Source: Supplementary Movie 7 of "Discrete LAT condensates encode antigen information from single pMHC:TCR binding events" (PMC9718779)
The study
The authors place living primary mouse T cells on a glass-supported lipid bilayer that stands in for an antigen-presenting cell. The bilayer carries the adhesion protein ICAM-1 and peptide-MHC (pMHC), the ligand of the T cell receptor. They image LAT, a membrane-anchored signalling scaffold downstream of the receptor, at the contact with the bilayer.

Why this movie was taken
It is a fluorophore control. Most of the paper's films use LAT-eGFP; here a primary mouse CD4+ T cell, transduced with LAT-mCherry (orange), is on a bilayer with ICAM-1 and the agonist MCC(Atto647N)-pMHC at 0.56 per µm². Only the LAT-mCherry channel appears to be shown, in a single panel; pMHC is not visible. A calcium-responsive dye was also present for another experiment and is not shown. TIRF microscopy (560 nm excitation) lights only the part of the cell close to the bilayer. 150 frames, printed clock 3.8 to 335.5 s, about 2.2 s apart on average. Scale bar 4 µm.

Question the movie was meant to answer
How is LAT-mCherry distributed at the contact over time, and does it behave like LAT-eGFP?

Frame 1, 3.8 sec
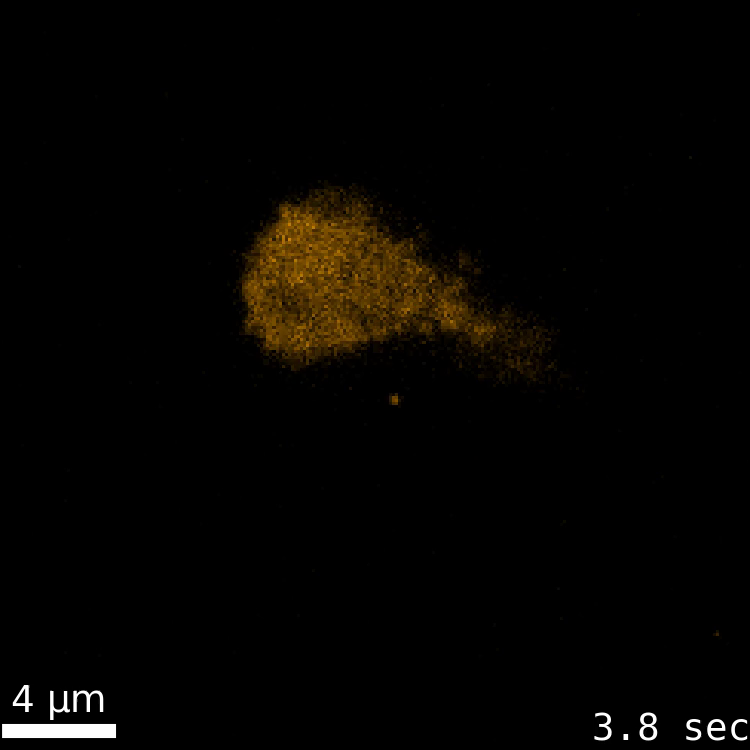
The T cell is crawling or poised to crawl on its mock antigen-presenting surface, with LAT still spread through the contact and not gathered into distinct clusters. LFA-1 on the cell grips ICAM-1, while T cell receptors scan for agonist pMHC; at 0.56 per µm², a footprint of about 30 µm² would cover only some 15 to 20 ligands. From other work, a bound receptor is phosphorylated by Lck and recruits ZAP-70, which phosphorylates LAT's tyrosines. Grb2, SOS and PLCγ1 then crosslink LAT into assemblies that feed the calcium and Ras pathways. The movie asks whether LAT-mCherry shows the same distribution and any such clustering as LAT-eGFP, since a fluorescent tag could itself promote or hinder assembly.

Here the cell has a broad, closely apposed body about 6 µm across, tapering through a neck into a dim extension. That asymmetry suggests a migrating cell with a wide front and a trailing uropod, though one frame cannot give direction. LAT-mCherry is grainy but near-uniform; the modestly brighter patches at the margins and neck could be closer membrane, folds or vesicles as easily as enriched LAT. The dim extension probably lies farther from the bilayer, because TIRF excitation falls off with height. A single tiny point sits on bare bilayer about 2 µm from the cell, so it is probably stuck material and no part of the contact. Whether any receptor has bound cannot be told, as pMHC is not shown.

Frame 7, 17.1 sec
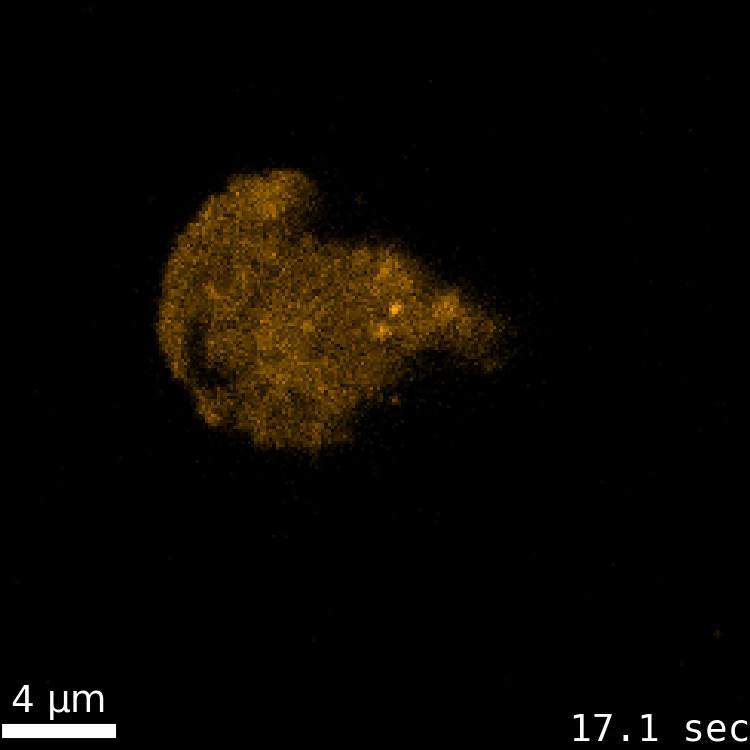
The T cell is throwing out a new lamellipodium, which settles the polarity left open earlier: the broad side is the front and the tapered neck the uropod. The front first stalled and became ragged until about 12.7 s, then advanced 3 to 4 µm in under 5 s as a smooth crescent, while the tail shortened and drew forward. That speed probably combines Arp2/3-driven actin growth with already extended membrane touching down on ICAM-1. The dark pocket behind the leading rim suggests membrane arched off the bilayer, beyond TIRF reach, rather than loss of LAT. The larger footprint lets the cell scan more pMHC.

LAT-mCherry still spreads fairly evenly, including into the new lamella, but two small bright spots now stand out near the neck. They could be early LAT assemblies, or LAT-bearing vesicles, which often gather around the centrosome near the uropod in migrating T cells. Persistence and growth would favour assemblies.

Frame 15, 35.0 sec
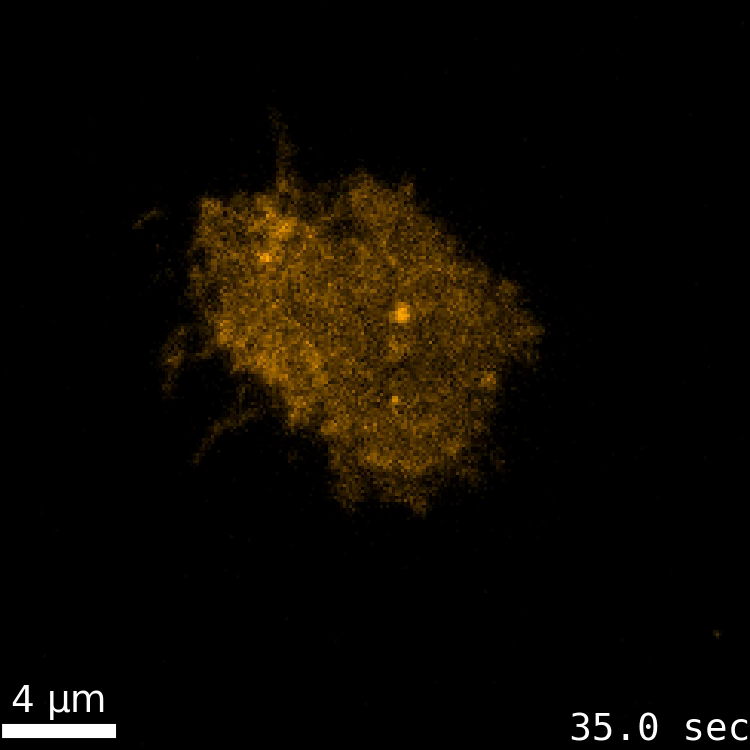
The T cell has given up its migrating shape and is settling into a spread, roughly symmetric contact. The front pushed on about 3 µm until 23.8 s, then turned ragged and, after 28.2 s, drew back about 3 to 4 µm, leaving retraction fibres where LFA-1 probably still held ICAM-1. Meanwhile the former neck and uropod flattened into broad lamella. Actin growth has probably shifted away from one leading edge; receptor signalling is known to deliver such a stop signal, but migrating T cells also pause and repolarise without antigen.

Most LAT-mCherry remains diffuse. One of the two neck spots has persisted, brightened and enlarged, while hardly moving relative to the bilayer as the cell reshaped around it; the other has faded. That favours a growing LAT assembly near an engaged receptor, though centrosomal vesicles remain possible. The tiny point first seen on bare bilayer at 3.8 s is now covered by the cell and has not moved. It went dark at 6.0 s and returned before the cell reached it, so it is probably blinking material stuck to the bilayer, not LAT assembly. Brighter patches in the retracting front may just be folded membrane.

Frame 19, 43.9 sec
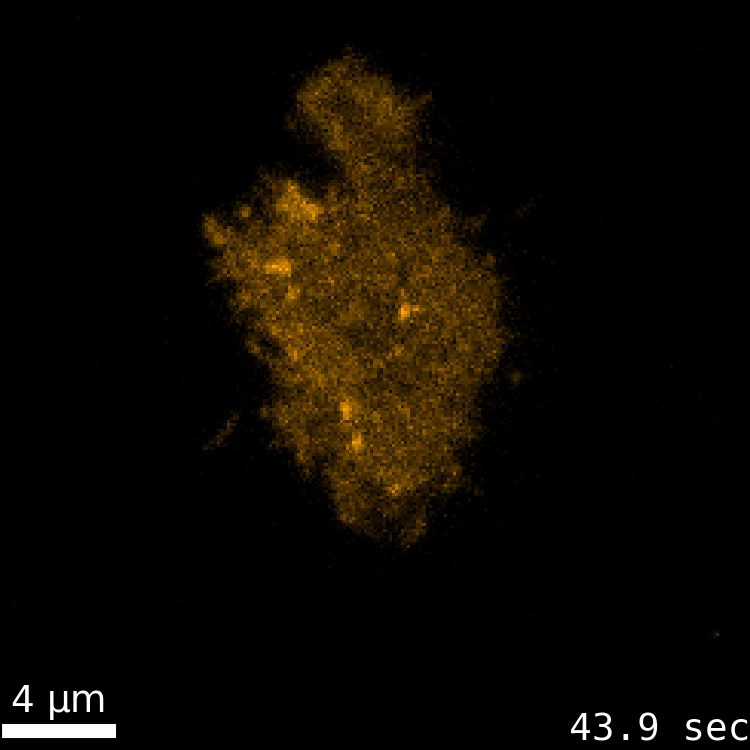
The T cell has resumed searching, so the settling I described was a brief pause rather than a lasting stop signal. It has pushed a new lobe roughly 4 µm out from one flank of the old front, steadily at about 0.5 µm/s, while the opposite end crept out about 1 µm and the side margins drew in. Probably Arp2/3-driven actin growth has been redirected while myosin narrows the flanks; membrane touching down on ICAM-1 could add to the apparent speed. LAT-mCherry enters the lobe diffusely, without spots.

The central LAT spot has stayed almost fixed but has become irregular and no brighter, which suits a dispersing assembly or a vesicle group shifting shape. Two new spots in the opposite half appeared by 39.4 and 41.6 s and are still in place, making them better candidates for new receptor-driven assemblies. A spot in the old front enlarged while moving inward with the retreating margin, so actin flow or folded membrane may explain it.

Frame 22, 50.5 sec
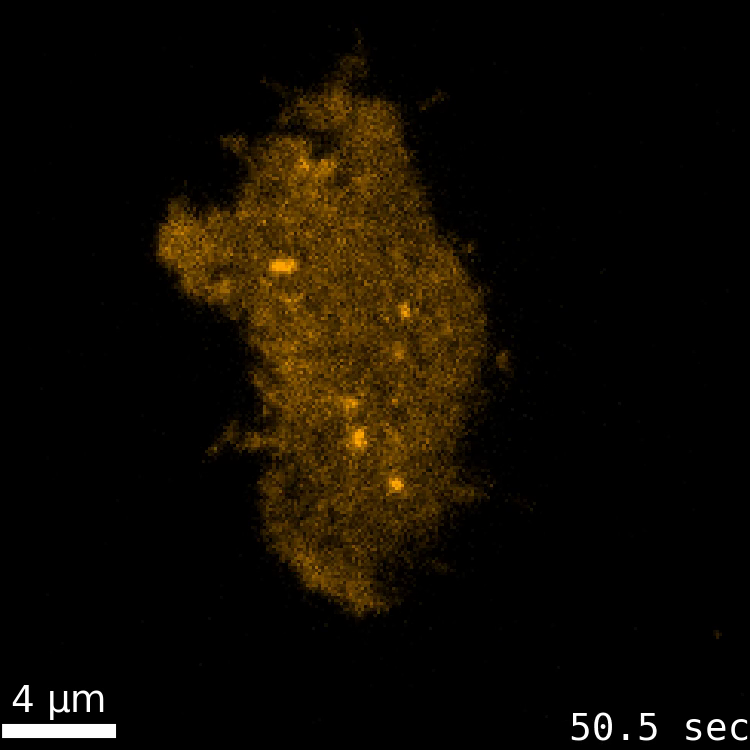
The T cell is still searching, but it has swapped leading edges and is stretched between competing protrusions. The lobe it had just extended became ragged and drew back about 1 to 1.5 µm, leaving thin fibres, while the opposite end advanced about 2.5 to 3 µm at a steady 0.4 µm/s and a blunt lobe swelled from the flank after 46.1 s. Actin polymerisation is probably moving between sites, with no single front winning, so receptor signalling has not yet imposed a lasting stop.

LAT is meanwhile becoming more punctate, though most remains diffuse. One spot behind the flank lobe compacted and brightened without moving as the margin advanced, making folded membrane less likely there. Of the newer pair, one brightened while its neighbour stayed much the same; another spot nearer the advancing end sharpened by 48.3 s. The central spot persists, smaller. Independent rise and decay at fixed sites suits local LAT assembly around scattered engaged receptors, although docked vesicles could look similar. The footprint, now roughly 130 µm², should cover some 70 ligands, far more than the spots seen.

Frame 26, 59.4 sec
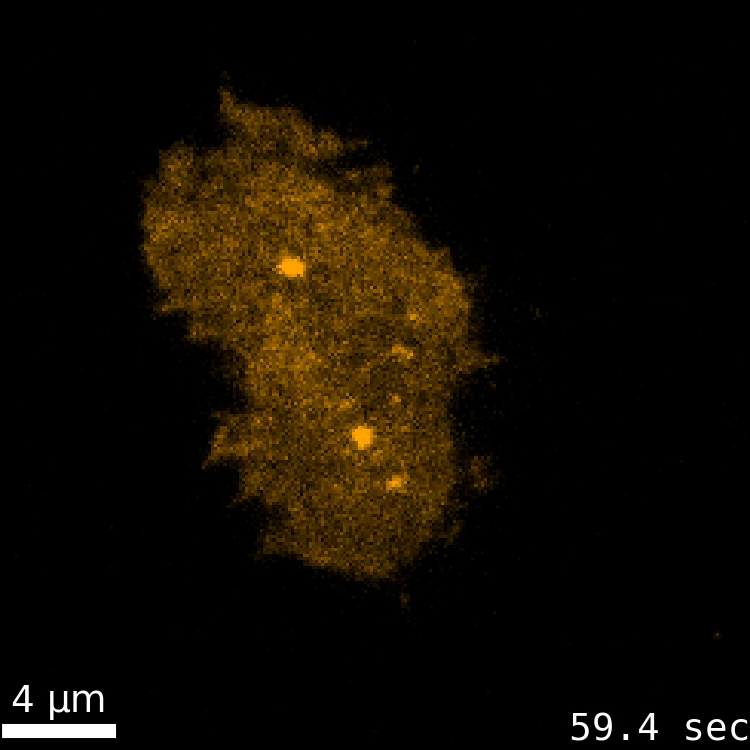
The T cell's LAT is concentrating at two fixed sites while older sites fade, and its leading edge has shifted again. The spot behind the flank lobe and the brighter of the newer pair both became larger and more intense, mainly between 54.9 and 57.1 s, moving no more than about 0.3 µm. The central spot, first visible around 17 s, is now barely above background, and the pair's neighbour faded in place by 57.1 s rather than visibly merging. LAT crosslinking probably outpaces dephosphorylation at some receptors and loses at others, perhaps after ligand release. This individual growth and decay favours assemblies over one vesicle pool, though docking and departure of vesicles could mimic it.

The opposite end, previously advancing, retreated about 1.2 µm, and the old front's ragged lobe collapsed. The flank lobe advanced until about 54.9 s, then stalled but widened, filling the notch beside it. Actin growth has probably shifted to that side. The cell is still reshaping, so the growing LAT spots have not stopped its search.

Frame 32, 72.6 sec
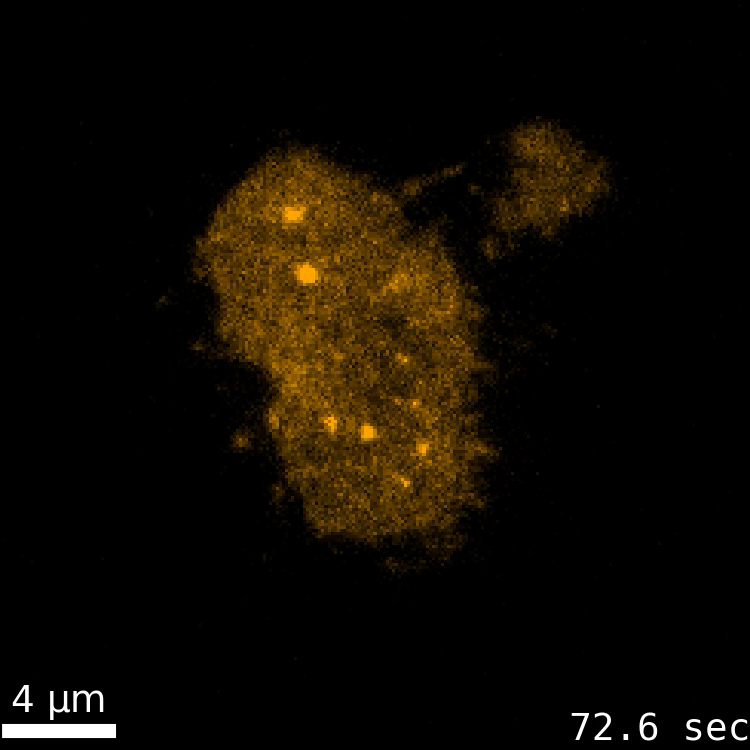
The T cell is reversing its polarity again: the flank lobe has collapsed while new LAT-bearing membrane lands beyond the opposite flank. After 63.8 s the lobe's margin drew back about 2 µm, leaving fibres, and both ends also retracted, probably by myosin contraction with waning actin growth. From 65.9 s a detached patch appeared and grew to roughly 4 µm across. It is probably this cell's own protrusion, arched above TIRF reach and touching down at its tip; a thin process reaching toward it fits that, but a second transduced cell landing is possible.

LAT continues to assemble during retraction. A new spot near the first became clear by 65.9 s and brightened, and another beside the lower bright spot sharpened by 68.2 s. The flank spot stayed bright but drifted steadily inward about 0.6 µm, with its new neighbour moving similarly. This suggests slow coupling to retrograde actin flow, known for receptor microclusters, rather than fixed sites; vesicles remain possible.

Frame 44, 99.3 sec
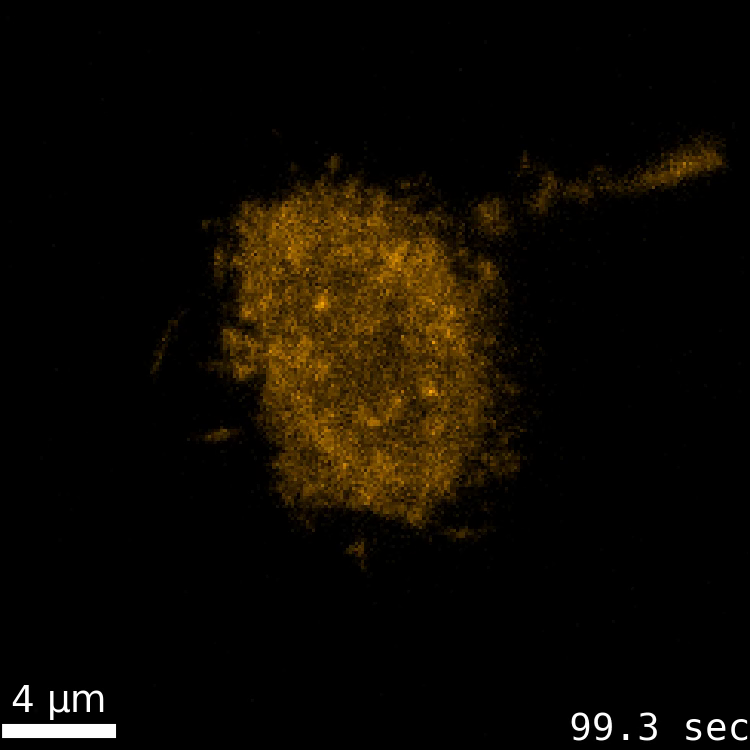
The T cell's LAT assemblies are mostly dissolving while its footprint pulls in toward a rounder shape. The brighter of the lower pair went first, losing half its signal between about 71 and 79 s and the rest by 93 s, while its neighbour was lost between 88 and 91 s. The newer upper spot was gone by about 93 s, having lasted under 30 s. The flank spot dimmed progressively from about 75 s, halving by about 91 s, and is still faintly present. The diffuse LAT did not fade comparably, so bleaching alone is unlikely. Dephosphorylation has probably overtaken LAT crosslinking, with or without ligand release. Assembly has not stopped: a faint spot in the opposite half brightened until about 90 s, then dimmed without moving.

The two upper spots drifted inward at about 0.04 µm/s alongside the retreating end, so cortical flow or bulk contraction could carry them, but the stationary spot shows this is not uniform.

The outlying patch became nearly continuous with the cell by about 80 to 86 s, which favours its own protrusion over a second cell. It then narrowed and reached about 4 µm farther, now with gaps near the body. Fine fibres around the margin are probably LFA-1-anchored membrane left by retraction.

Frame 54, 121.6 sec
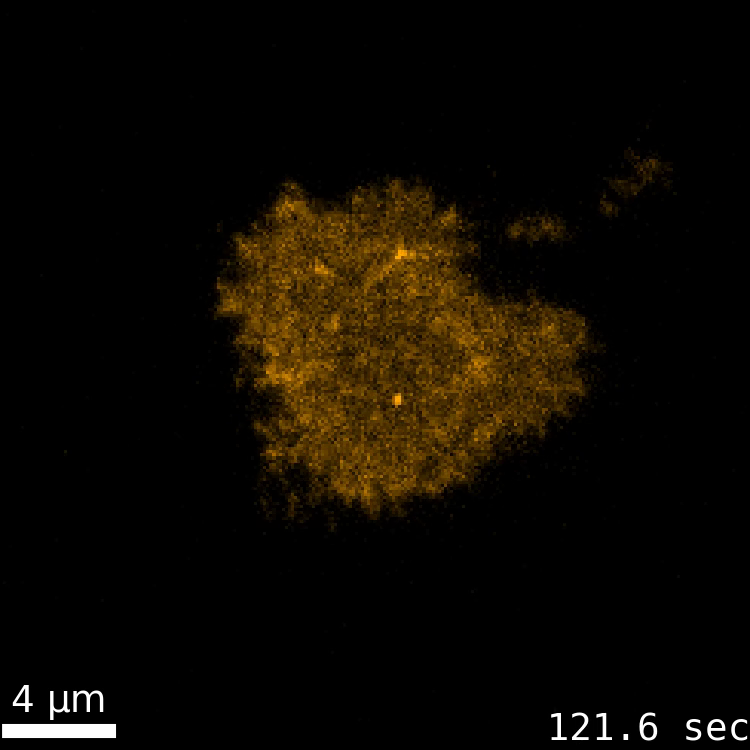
The T cell has paused, then repolarised again, while LAT begins to gather at new sites as the earlier assemblies finish dissolving. Its body stayed compact and oval until about 110 s. It then pushed a broad lobe from the flank facing the outlying process, advancing about 2.5 µm in 7 s, then slowing while it widened. Arp2/3-driven actin growth has probably shifted to that flank, as the outlying process breaks into dim patches, losing close contact.

LAT-mCherry enters the lobe diffusely. The stationary spot near that flank rebrightened around 108 s, then faded in place by 120 s. A spot behind the upper margin brightened steadily from about 110 s while holding its place, which suits LAT crosslinking at one site; the curved streak trailing it at 121.6 s is probably a passing tubule or a fold. Weaker spots appeared beside it and at the base of the new lobe. The tiniest, sharpest point, prominent at 121.6 s, is the one already seen on bare bilayer at 3.8 s. It flickers without moving, so it is probably stuck material and not renewed LAT assembly.

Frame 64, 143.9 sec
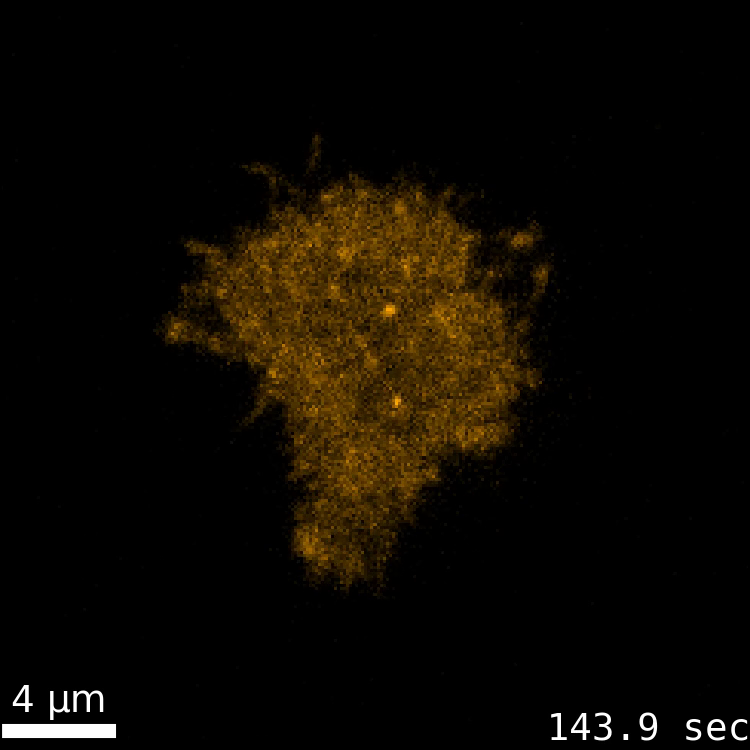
The T cell has switched fronts again while LAT assembles and disperses at several sites. The flank lobe held until 128.2 s, then drew back about 2 µm, leaving a fibre. From about 132.6 s a narrow lobe advanced about 2.5 µm from the lower end at roughly 0.2 µm/s, LAT entering it diffusely. The outlying process was reeled in, probably by myosin. The margins keep probing, yet the centre of the footprint has shifted less than 2 µm since 59.4 s, so this is repolarising in place more than crawling. Whether receptor signalling holds it there cannot be told.

Four LAT spots stood out at 126–128 s, all weak or gone by 143.9 s; the flank spot vanished as its lobe collapsed. The upper one was compact and stayed put until 132.6 s, as a local assembly should, though it then stretched into a streak, as tubular vesicles might. A new spot condensed from a hazy patch after 132.6 s and drifted inward about 0.3 to 0.5 µm. The tiny fixed point nearly disappeared by 126.0 s and rebrightened by 143.9 s, but blinking of material stuck to the bilayer explains that better than repeated LAT assembly.

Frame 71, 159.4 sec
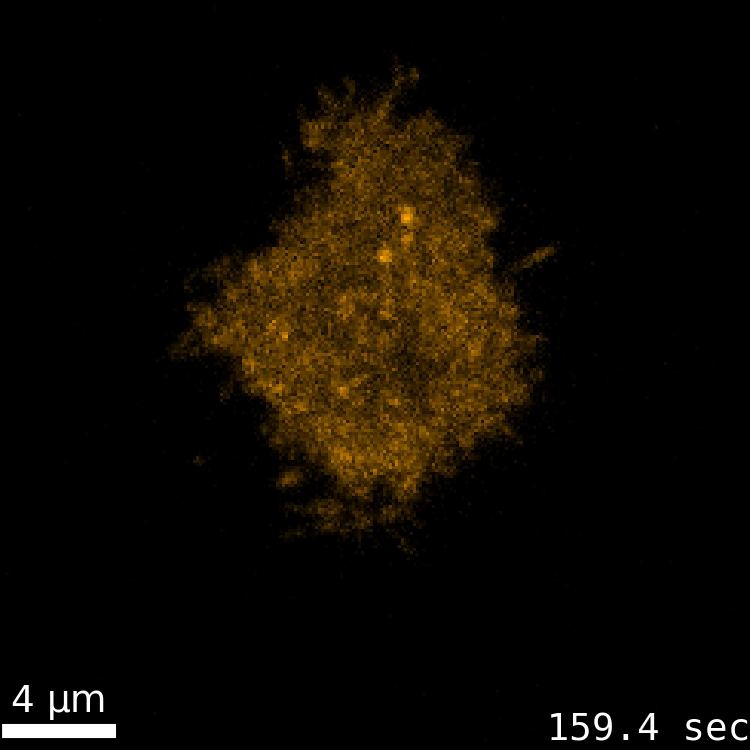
The T cell has moved its front to the opposite end again, and its brightest LAT spots now lie behind that new front. The upper margin advanced about 3 µm at a fairly steady 0.25 µm/s before fraying into fibres, while the lower lobe narrowed by 150.5 s and broke into dim patches. Arp2/3-driven actin growth has probably moved to the upper end, while myosin pulls in or lifts the lower lobe.

LAT-mCherry enters the new lamella diffusely. A faint spot behind the margin brightened progressively from about 148 s and drifted only 0.3–0.4 µm rearward as the edge moved forward, consistent with a growing assembly weakly coupled to actin flow. A second spot appeared nearby by 155.0 s, dimmed and rebrightened in place, and a third, small one flanks the first. The spot that had condensed earlier lost about half its signal between 146.1 and 148.3 s and faded over the next several seconds, which suits disassembly better than the departure of a single vesicle.

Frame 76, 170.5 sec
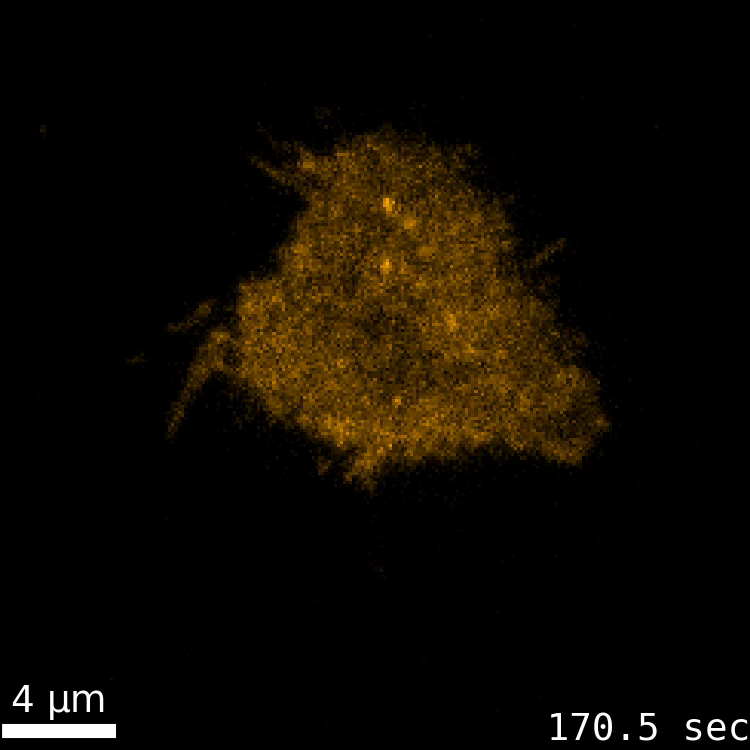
The T cell has shifted its front again, from the upper end to the lower flank opposite the old left lobe. The new lobe advanced about 2.5 µm at a fairly steady 0.25 µm/s from 161.6 s, while the upper margin drew back 1 to 2 µm, the lower end shortened and the other flank pulled in, leaving a long forked fibre probably still held by LFA-1. Myosin contraction and redirected actin growth would produce this exchange. LAT-mCherry enters the new lobe diffusely.

The two main LAT spots behind the former front persisted, drifting only 0.3 to 0.4 µm inward, so they outlasted that protrusion. By 170.5 s one had dimmed, and a brighter spot appeared about 1 µm away within one frame. That abruptness fits vesicle docking, a jump, or rapid LAT assembly at another receptor. Behind the new lobe, a hazy spot brightened until 166.1 s, then stretched and dimmed in place.

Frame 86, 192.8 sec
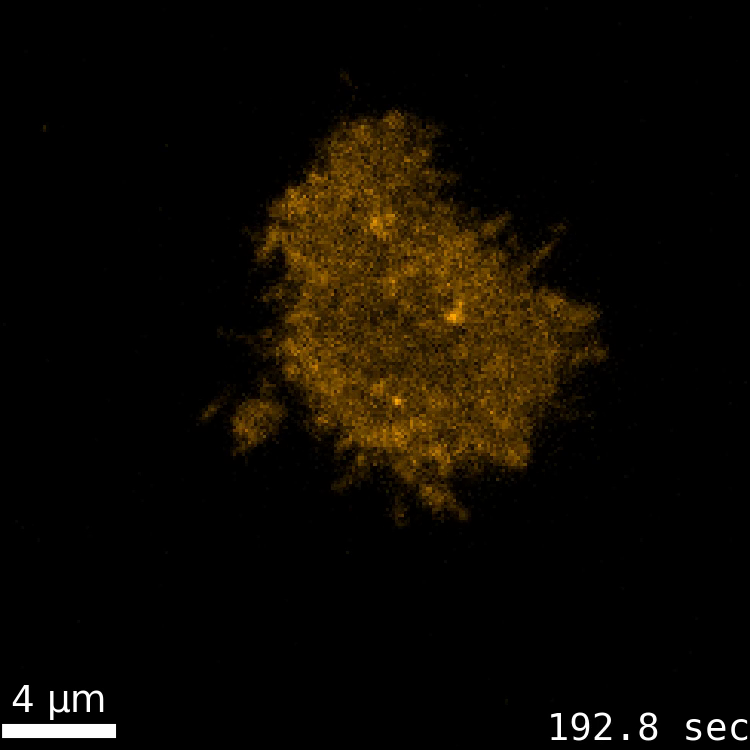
The T cell has withdrawn its newest front and is probing from several margins at once after more than three minutes. It is reshaping more than travelling, since the centre of its footprint has moved only about 3.5 µm since 59.4 s, or about 1.5 µm per minute. The lower flank lobe held until 177.1 s, then retreated about 2.5 µm. The opposite flank also drew in about 1.5 µm, and its forked fibre disappeared. The upper end crept forward about 1 µm after 181.7 s, while small lobes and an isolated patch appeared around the edge, probably membrane touching down on ICAM-1.

LAT behaves differently at each site. The uppermost spot broadened, then became hazy by 192.8 s, drifting about 0.7 µm inward as its margin advanced, which suits an assembly coupled to retrograde actin flow before dispersing. The spot below it faded by 177.1 s and returned only weakly near 184 s. The flank spot dimmed around 177–182 s and later rebrightened in place. Diffuse LAT around it fell by only about a tenth meanwhile, so repeated LAT assembly at an engaged receptor or a docked vesicle fits better than membrane lifting there.

